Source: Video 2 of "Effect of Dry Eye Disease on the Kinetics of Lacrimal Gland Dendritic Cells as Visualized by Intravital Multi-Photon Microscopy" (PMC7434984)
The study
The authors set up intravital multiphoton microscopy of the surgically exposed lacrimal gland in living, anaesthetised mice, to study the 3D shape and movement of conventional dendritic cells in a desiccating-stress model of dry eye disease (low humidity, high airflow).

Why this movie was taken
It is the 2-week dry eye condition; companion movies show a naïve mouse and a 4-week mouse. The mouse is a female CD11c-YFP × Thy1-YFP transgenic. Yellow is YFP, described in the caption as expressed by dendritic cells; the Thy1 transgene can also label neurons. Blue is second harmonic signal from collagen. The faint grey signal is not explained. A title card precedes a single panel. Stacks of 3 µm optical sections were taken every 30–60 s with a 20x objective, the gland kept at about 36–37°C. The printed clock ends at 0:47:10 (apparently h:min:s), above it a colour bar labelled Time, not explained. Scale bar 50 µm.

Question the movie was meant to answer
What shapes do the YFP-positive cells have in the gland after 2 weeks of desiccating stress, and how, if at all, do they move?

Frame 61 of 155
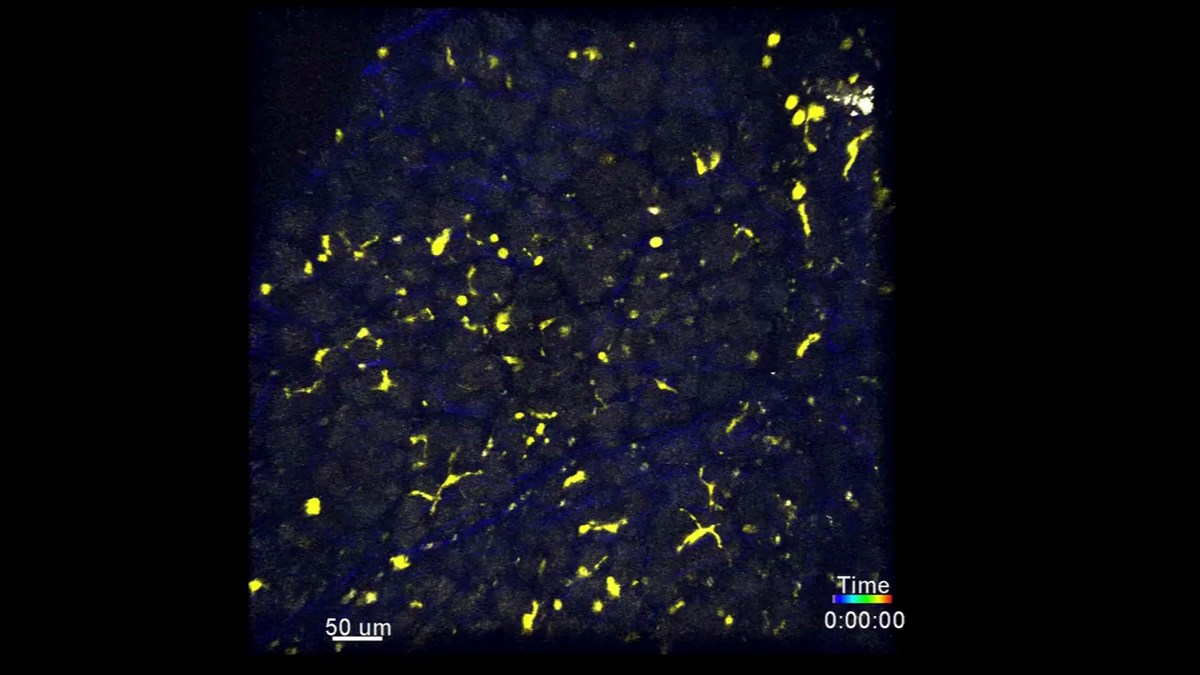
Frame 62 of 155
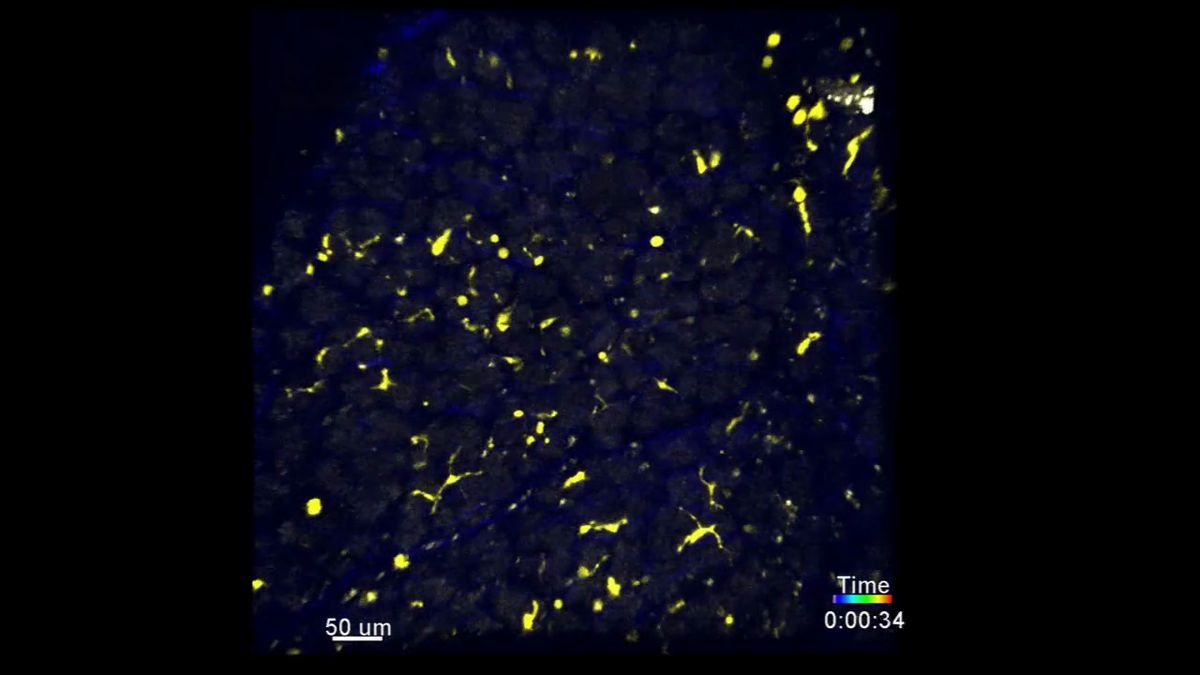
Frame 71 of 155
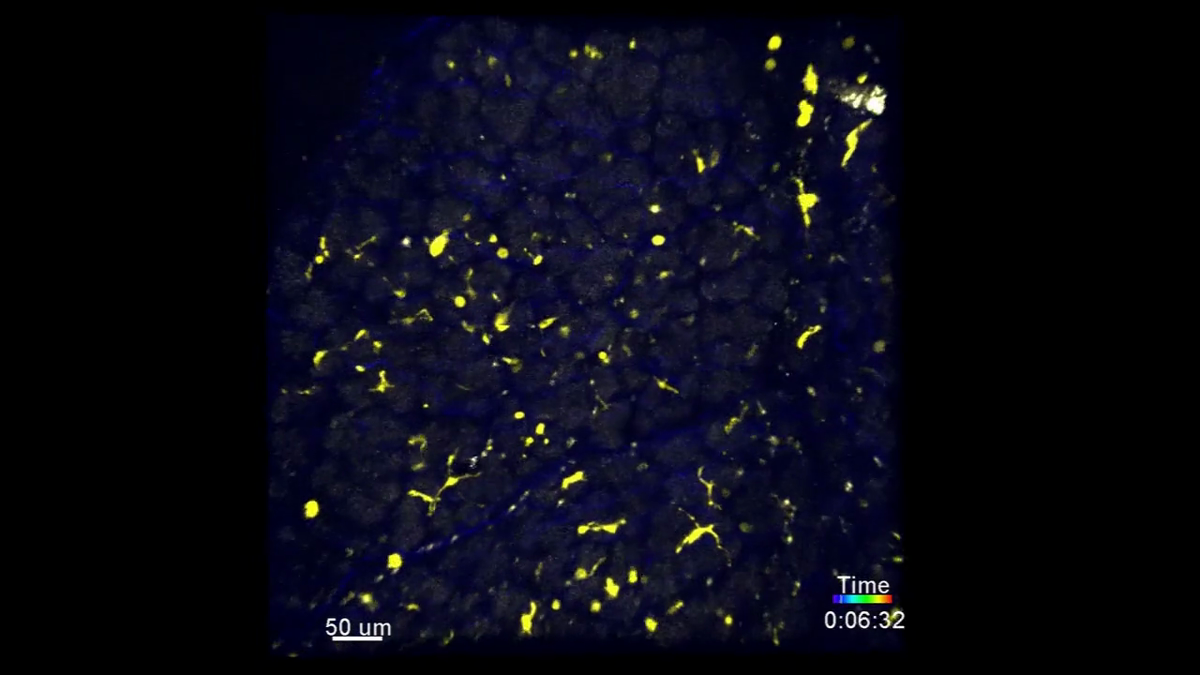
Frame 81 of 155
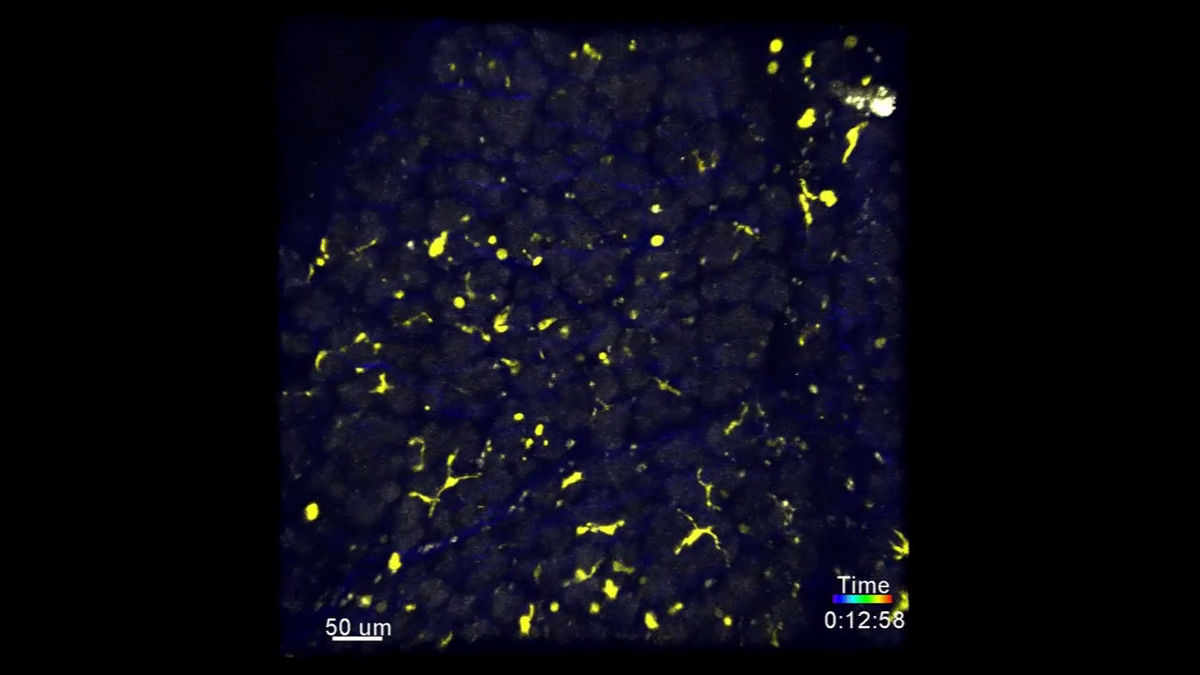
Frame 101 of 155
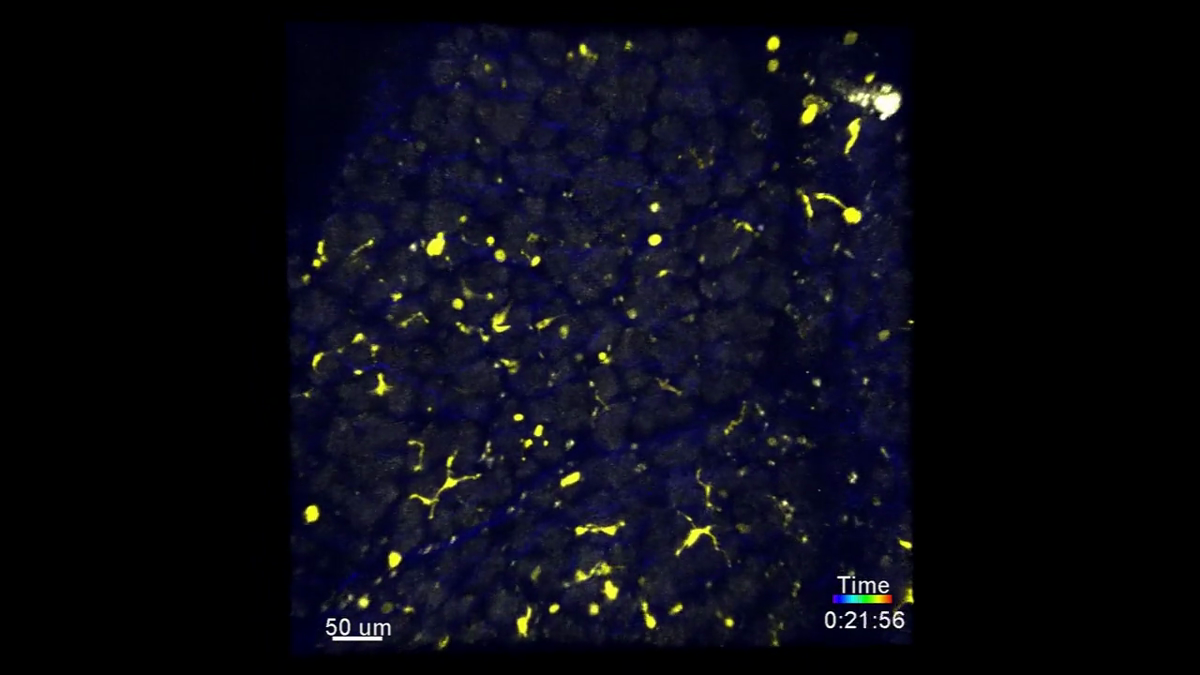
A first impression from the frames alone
The main crawler makes an out-and-back loop and ends near where it started. Seen: measured against the stationary round pair among the acini, the cell moves about 55 µm from its starting point by about 21–24 min, then comes back along a somewhat different path and ends only about 20 µm from its start, near where its tail tip had been held. Its tail stays anchored during the outward run, and the return begins by pulling the body toward that tail. Inference: the rear attachment may act as a tether or memory, so the cell surveys a confined territory rather than migrating through the gland. Net displacement would then badly understate its motility. Alternative: an ordinary random walk that happened to turn back.

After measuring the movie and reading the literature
Dry-eye gland immune cell doubles back
In a dry-eye mouse tear gland, one glowing immune cell crawled about 60 µm away trailing a long tail, then its tail end appeared to become its new front and it came most of the way back; the paper's figure of what looks like the same cell stops just as the return begins.

The tests that would settle the mechanism cannot be made here: there is no front or rear marker, no depth, no tail cutting, and only 1 looping cell. What can be checked is the movement, and it holds. A bright YFP-positive cell in the acinus-poor strip moves out about 60 µm by 23 min and returns to within about 14-24 µm of its start by 47 min. I used three references because the strip deforms: landmarks just below the cell move about 24 µm upward while the acini hardly move. The end point depends on that choice; the loop does not. The path is about 140 µm, so start-to-end displacement badly understates this cell's motility.

The first reader's account of the tail is partly right. The tip slides before it settles and holds still only from about 20 to 25 min. As the return begins it slips about 9 px, then thickens, sharpens and extends back, and the body flows into it while a new trailing fibre forms at the opposite end. This looks like a rear becoming a front rather than a body hauled in on a fixed line. Two measurements fit a tether just as well: the body gets closer to the old tip at every step and ends 8.6 px from it, although the middle steps run 55-66 degrees off it. I put repolarisation at about 65%, tether and trail or cue attraction at about 15% each. These angles were not corrected for local drift.

Confinement is not supported as a rule. Of 3 crawlers followed by eye in this movie, 1 looped, 1 moved about 56 µm one way to a branched dendritic cell, and 1 left the field early. No loop was found in 2 of 2 other movies, but the tracker also missed the known loop, so that is weak. Simulated walks from this cell's own steps seldom turn back so fully; the cell was chosen because it did.

The paper's Figure 5A appears to use this very cell as its 2-week example, with a track ending at 30 min, just as the return starts. The example of longer travel largely reverses in the remaining 17 min. But the paper also gives a meandering index of 0.147 at 2 weeks, unchanged from naïve, and calls the pattern suggestive of a random walk. Low directionality is known in dry-eye cornea, crawling with a uropod in dermal dendritic cells, and return along a cell's own path in vitro. This is one clear, unplotted example of a known kind of movement.

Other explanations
1. Held tail acting as elastic tether or memory (about 15%). For: the early return points along the tail, the distance to the old tip falls at every step and the body ends 8.6 px from it. Against: the anchor slips and re-extends, and the middle of the return leaves the axis. Needs tail cutting; not possible here.

2. Attraction to its own trail (as in PMC8257581) or to a fixed cue near the strip (about 15%). For: the early return lies within 5 px of the outward path. Against: it departs by 10-15 px later, and 2 of 3 hand-checked crawlers were not seen to return. Could coexist with repolarisation.

3. Drift or projection artefact (under 5%). Local drift is real but changes the end distance only between 14 and 24 µm. Hidden depth movement could make the return less complete in 3D.

4. Two cells mistaken for one (under 3%). A static fibre-like cell overlaps the crawler early, but stays put and fades by frames 117-120; the crawler is continuous.

5. Confined territory as a general rule: not supported. 1 of 3 looped; one other moved about 56 µm one way to a branched dendritic cell, and one left the field.

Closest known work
Nearest overall: PMC7434984 (opened; source), apparently the same cell, outward run only, with low meandering read as a random walk. What is left as new: the return leg and the front-rear exchange of 1 cell.

PMC2583051 (opened, passages): dermal dendritic cells crawl at 3.7 µm/min with a trailing uropod-like structure, and move back and forth in place after pertussis toxin. Same kind of movement and speed; different tissue, and the back-and-forth is drug-induced.

PMC8257581 (opened, passages): MDCK cells on patterned tracks reverse at the edge of ground already visited; the authors propose this could help patrolling cells. Same idea as the 'memory' reading; in vitro and epithelial.

PMC7227427 (opened, passages): dry-eye cornea; dendritic cells with displacement about 9-11 µm in limbus and central cornea and meandering 0.17-0.30. Same low directionality; no single-cell reversal in the passages read.

PMC8595366 (abstract seen in search only): rear-to-front repolarisation in neutrophil-like cells in channels.

PMC10110959 (abstract seen only): immature dendritic cells switch migration modes often.

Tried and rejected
Drift explanation: tested with acinar registration and two local landmarks; the loop remains. One landmark (right streak) and the direct strip registration gave implausible or low-confidence tracks and were not used.

Automatic tracking as a population test: most tracks are static (main movie: 23 long tracks, median maximum 4.8 µm), it lost the looping cell, and one apparent 47 µm mover was an identity swap seen by eye. It fails its positive control and is only a rough guide.

Automatic tail-tip detection was unreliable where the cell overlapped the static fibre or the thin tail broke at threshold; those frames were judged by eye.

Chance simulations from one chosen cell: reported, not treated as evidence.

Not run: local-drift correction of the tail tip and return angles, 3D tracking, and any front/rear marker.

